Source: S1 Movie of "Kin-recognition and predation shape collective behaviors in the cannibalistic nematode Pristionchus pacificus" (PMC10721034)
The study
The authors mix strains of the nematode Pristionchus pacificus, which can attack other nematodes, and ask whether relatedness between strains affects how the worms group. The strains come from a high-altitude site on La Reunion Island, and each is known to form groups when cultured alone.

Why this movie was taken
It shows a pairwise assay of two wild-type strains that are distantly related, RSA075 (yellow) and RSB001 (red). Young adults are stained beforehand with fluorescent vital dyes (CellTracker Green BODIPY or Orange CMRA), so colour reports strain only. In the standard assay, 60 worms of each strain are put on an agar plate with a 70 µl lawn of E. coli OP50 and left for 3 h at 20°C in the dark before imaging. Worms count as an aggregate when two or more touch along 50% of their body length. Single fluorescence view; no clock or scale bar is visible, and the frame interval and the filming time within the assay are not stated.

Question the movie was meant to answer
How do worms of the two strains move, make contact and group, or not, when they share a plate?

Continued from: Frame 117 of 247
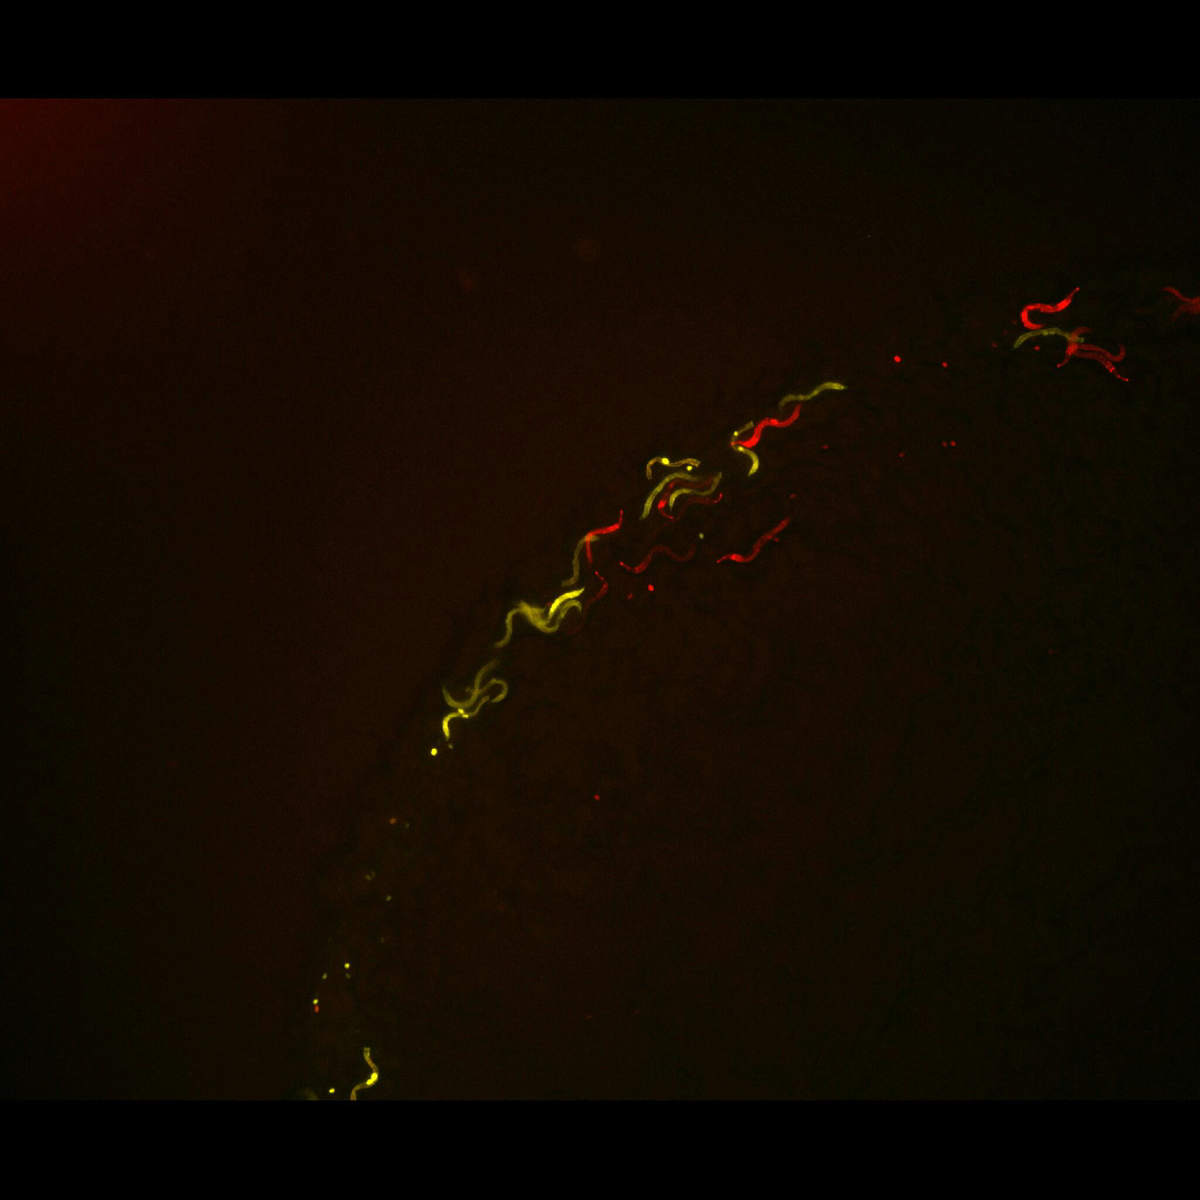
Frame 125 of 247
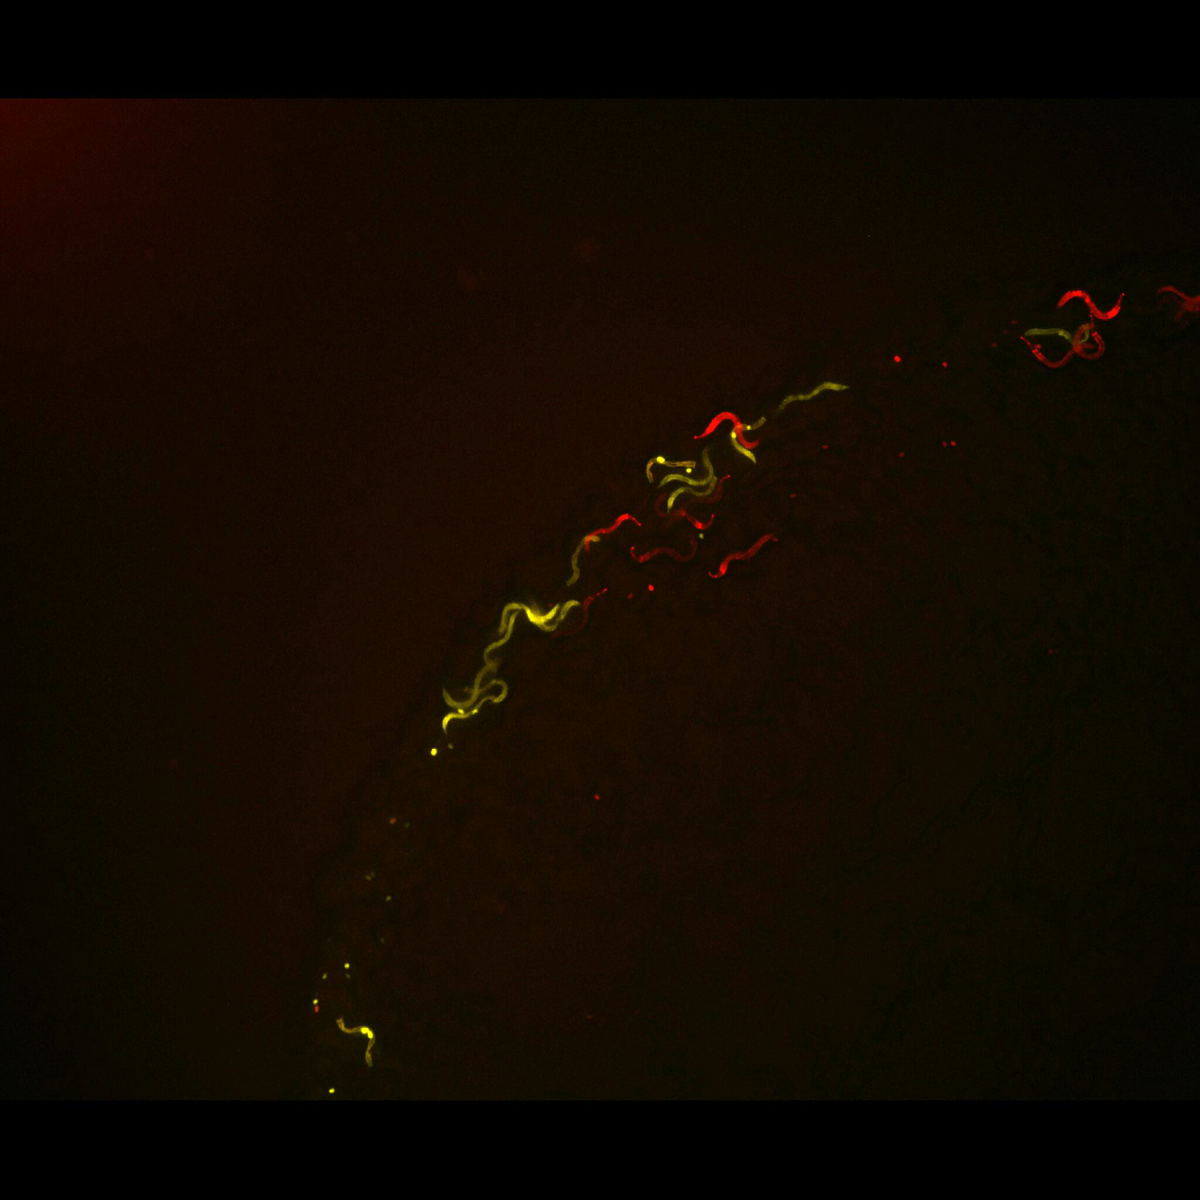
RSB001 worms in several groups change position around their RSA075 neighbours without leaving the probable lawn edge, so touch between strains is rearranged rather than ended. The bright RSB001 of the mixed pair first curls over its RSA075 partner, then extends out the other side. It stays crossed with that partner but loses its end contact with the lone RSA075, which hardly moves. Crossing a body mid-length without recoil supports tolerance, although this contact may miss the 50% criterion.

At the RSB001-rich end, a dim RSB001 loops around the RSA075 that entered the bundle, while the bright RSB001 shifts farther along toward its own strain and ends up touching its kin again. Its withdrawal therefore need not mean it left the group.

Mid-arc, a dim RSB001 slides partly out from beside two RSA075, and the long-lived RSB001 is reduced to near-end contact. The bright RSA075 meanwhile slides deeper among its kin, and the two RSA075 clusters link up. Kin groups tighten here, but one short interval cannot separate preference from grazing turnover.

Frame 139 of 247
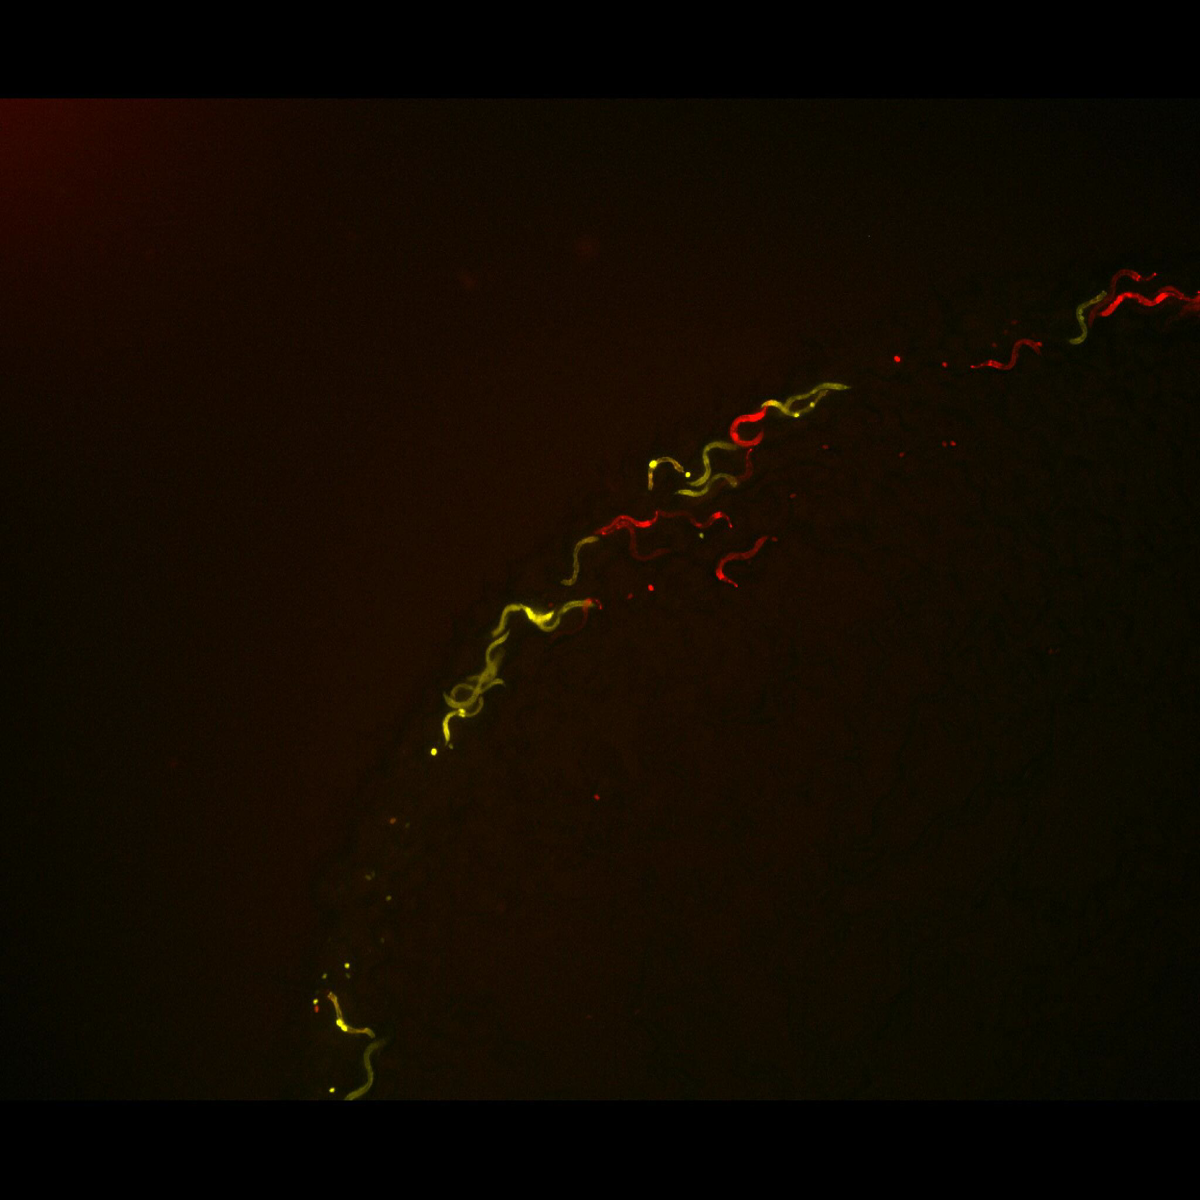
Same-strain contacts gain ground in this interval, mostly by worms sliding out of mixed overlaps. In the mixed pair, RSB001 first curls around its RSA075 partner. That partner then slides steadily out of the loop and along the formerly lone RSA075, probably meeting the 50% criterion, while RSB001 keeps only end contact with it. RSA075 is the one that leaves, but without a sudden recoil, so kin attraction, mild avoidance and forward grazing all fit. Late on, a different RSA075 from the neighbouring group extends until its end touches the curled RSB001, so a new mixed contact forms as the old one shrinks.

At the RSB001-rich end, the dim RSB001 unwinds from RSA075 early and moves off alone toward mid-arc, leaving its own strain too. RSA075 instead follows the bundle and keeps touching RSB001 at one end, which argues against simple kin sorting.

Nearer mid-arc, two RSB001 slide together end over end, and another reaches from beside RSA075 toward the curled RSB001. At the far RSA075 end, an incoming RSA075 meets the isolated worm nearly end to end. Kin bias looks somewhat more plausible, yet tolerance persists.

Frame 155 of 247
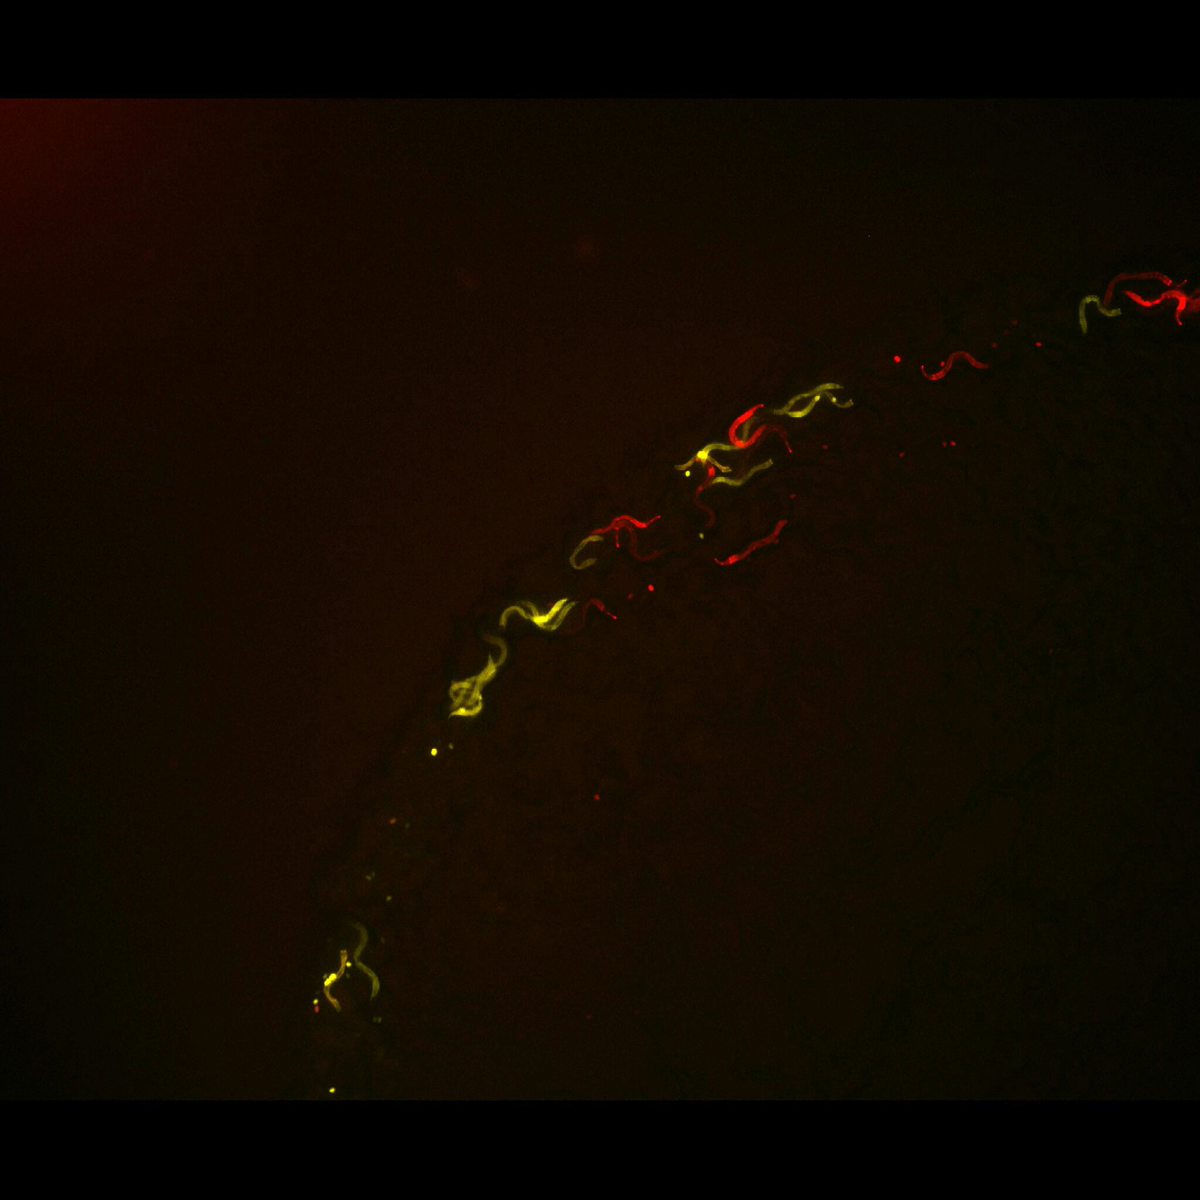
Both strains keep exchanging contacts mid-arc, so mixing shifts place rather than fading. One RSB001 slides off its own strain's overlap, hooks round and works its brighter end into a nearby RSA075 group. A bright-spotted RSA075 uncurls and joins the same group. The curled bright RSB001 loses its end contact with the RSA075 pair, which stays together, but keeps touching the RSA075 on its other side, while a dim RSB001 slides up and crosses it. RSB001 thus leave kin and meet kin in the same short spell, which gives the kin bias suggested last time no clear support.

The long-lived RSB001 keeps its one remaining RSA075 neighbour, which glides back along its flank and then begins to curl away, still touching near one end. Beside the RSA075 cluster, a different, dim RSB001 bends its brighter end outward as the RSA075 draw toward each other, without recoil. Beyond them, RSA075 pack into a tight knot, yet at the far end two RSA075 lose their end contact; one then slides past and settles beside the other without clear overlap. The dim RSB001 that left its bundle keeps moving alone toward mid-arc. Tolerance during grazing still explains most of this turnover, although local attraction could hold the RSA075 knot together.

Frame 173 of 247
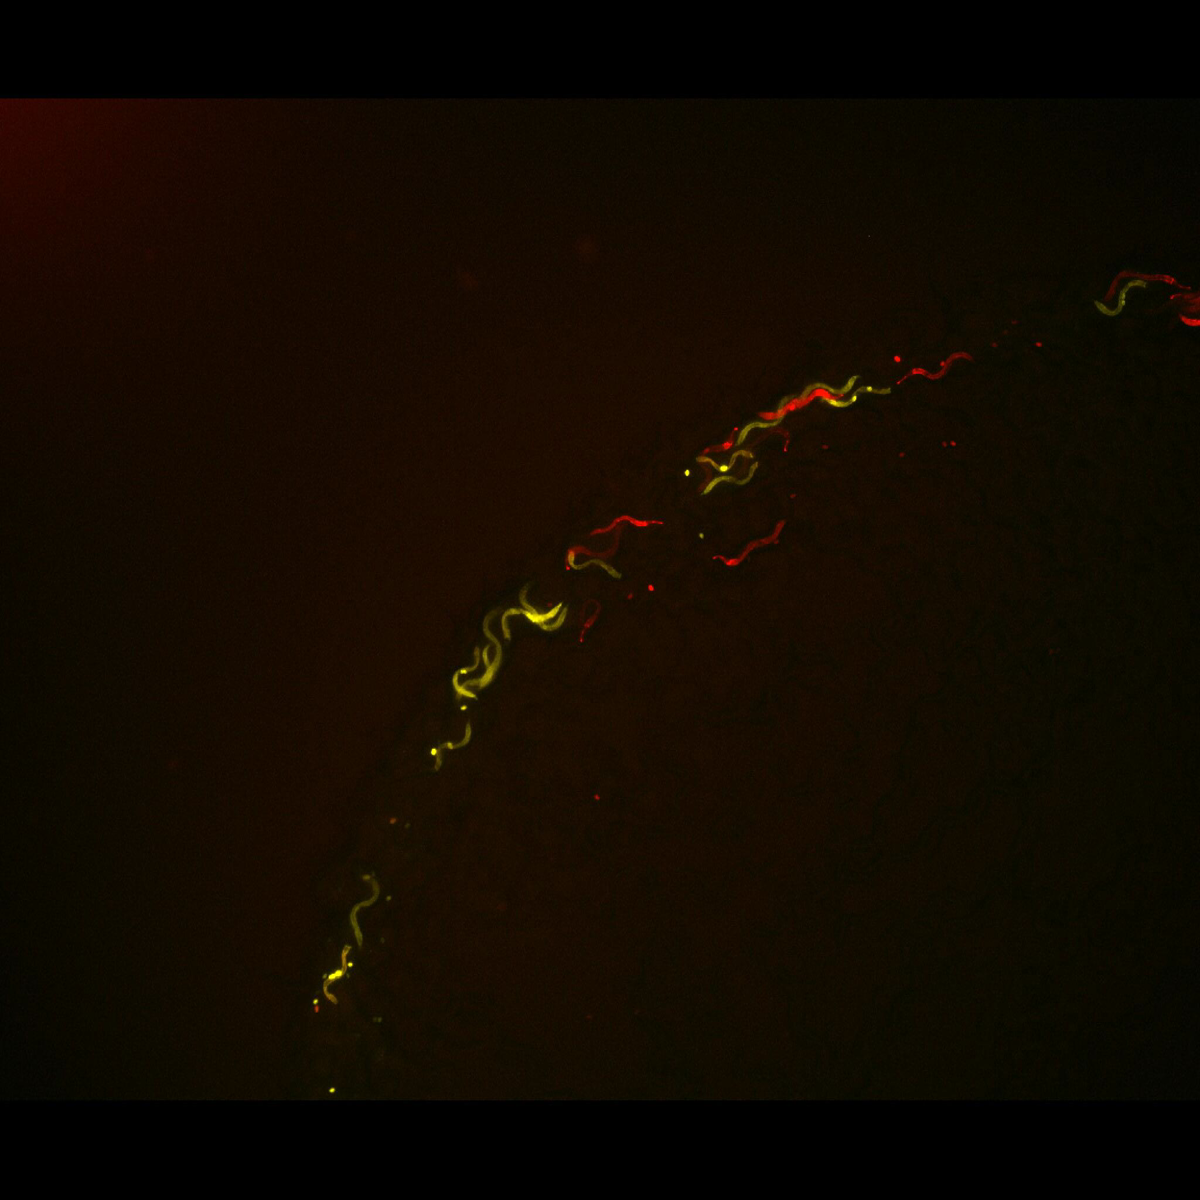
Mixing strengthens mid-arc because one RSB001 changes posture and then slides among RSA075. The curled bright RSB001 opens early, then glides along its RSA075 neighbour into the former RSA075 pair, as one of that pair extends the other way until its end meets an outlying RSB001. The bright RSB001 ends stretched lengthwise against RSA075, probably meeting the 50% criterion. Such sustained flank contact shows more tolerance than a brief crossing, although the narrow food strip may align their paths.

The long-lived RSB001 finally loses its last RSA075 neighbour: early on RSA075 uncurls and swings away, while RSB001 hardly moves. RSA075 then meets the end of a dim RSB001 lying just beside it, so it changes RSB001 partner rather than leaving the strain.

The RSA075 knot, by contrast, loosens: one member slides out toward the RSA075-rich end and separates, while the others spread along the arc and stay linked. Any attraction holding that knot was therefore short-lived. Nearby, another dim RSB001 curls its brighter end farther from the RSA075 cluster.

At the RSB001-rich end, RSA075 moves closer alongside a dim RSB001 as brighter RSB001 shift out of view. Kin and non-kin contacts both remain reversible, favouring tolerance during grazing over strict sorting.

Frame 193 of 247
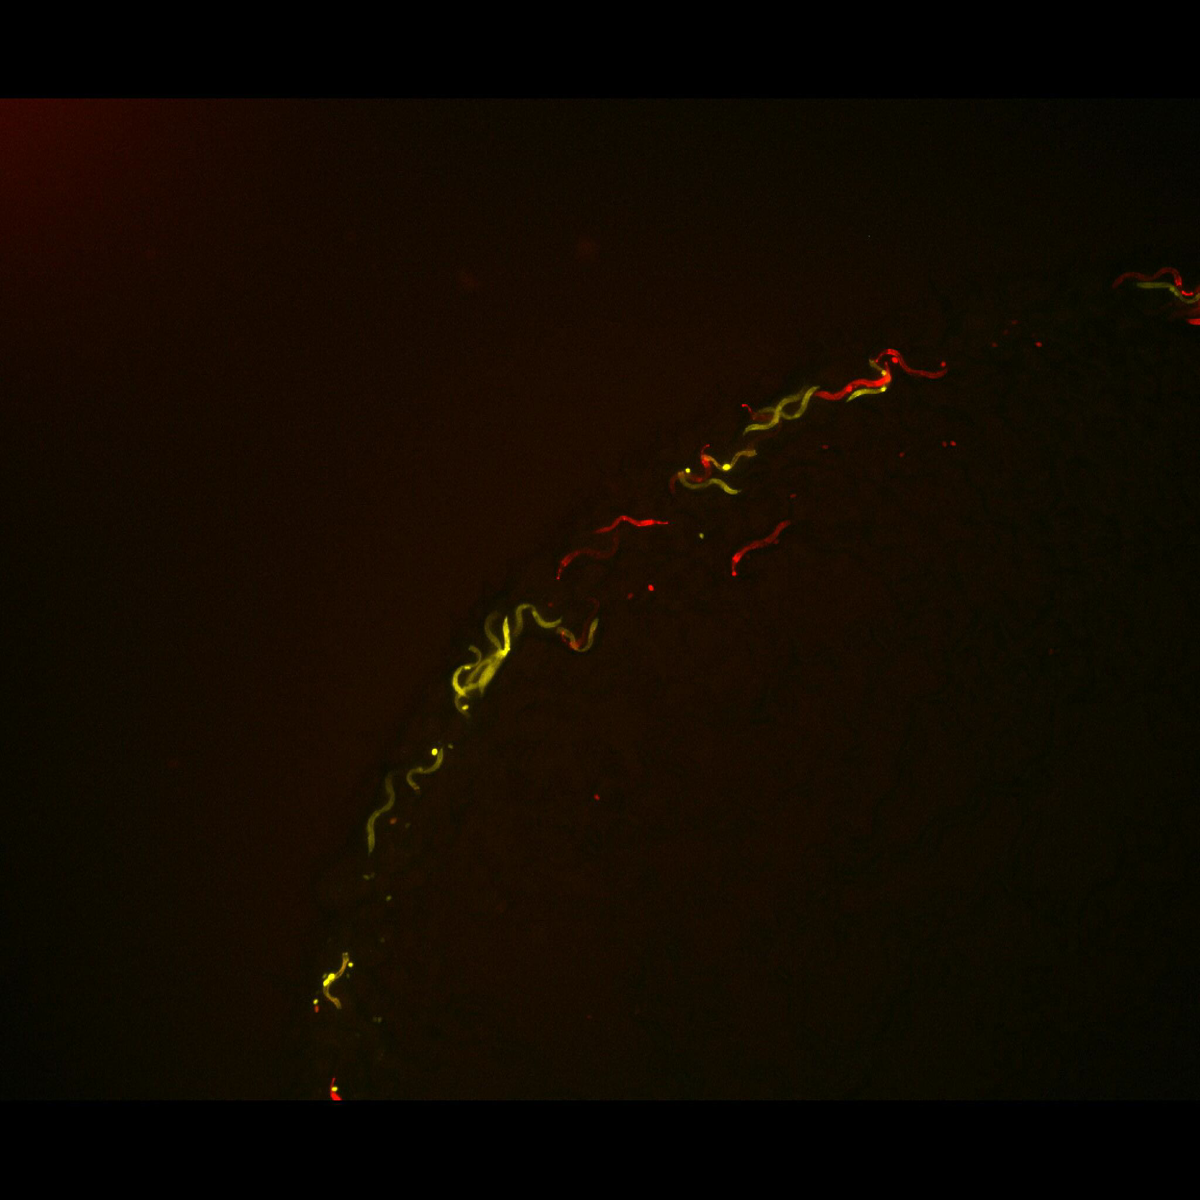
Worms of both strains swap partners again, and RSA075 leaves one RSB001 only to settle beside another. Mid-arc, the RSA075 that met a dim RSB001 end to end curls away early, slides across the gap and folds along a second dim RSB001, the one beside the RSA075 cluster, probably meeting the 50% criterion. RSA075 from the nearby cluster lie within reach, so attraction to either neighbour, or chance during grazing, could explain where it stops.

Avoidance is a possible reading elsewhere. A dim RSB001 whose brighter end, probably the head, lay against an RSA075 backs out late by about two-thirds of a body length in three frames, one of the quickest withdrawals yet. It stops against two other RSA075, so this is not flight from the strain, but a response to head contact or an ordinary reversal would both fit.

The sustained flank contact reported last time loosens. The bright RSB001 slides gradually toward the RSB001-rich end while the outlying RSB001 bends back, and the two meet late. One RSA075 still lies beside its leading part, whereas two others stay behind, entwined.

At the RSB001-rich end, RSA075 straightens alongside a dim RSB001. Toward the other end, two RSA075 approach nearly end to end, and an RSB001 appears at the view's edge. Tolerant, reversible contact still fits most of this.

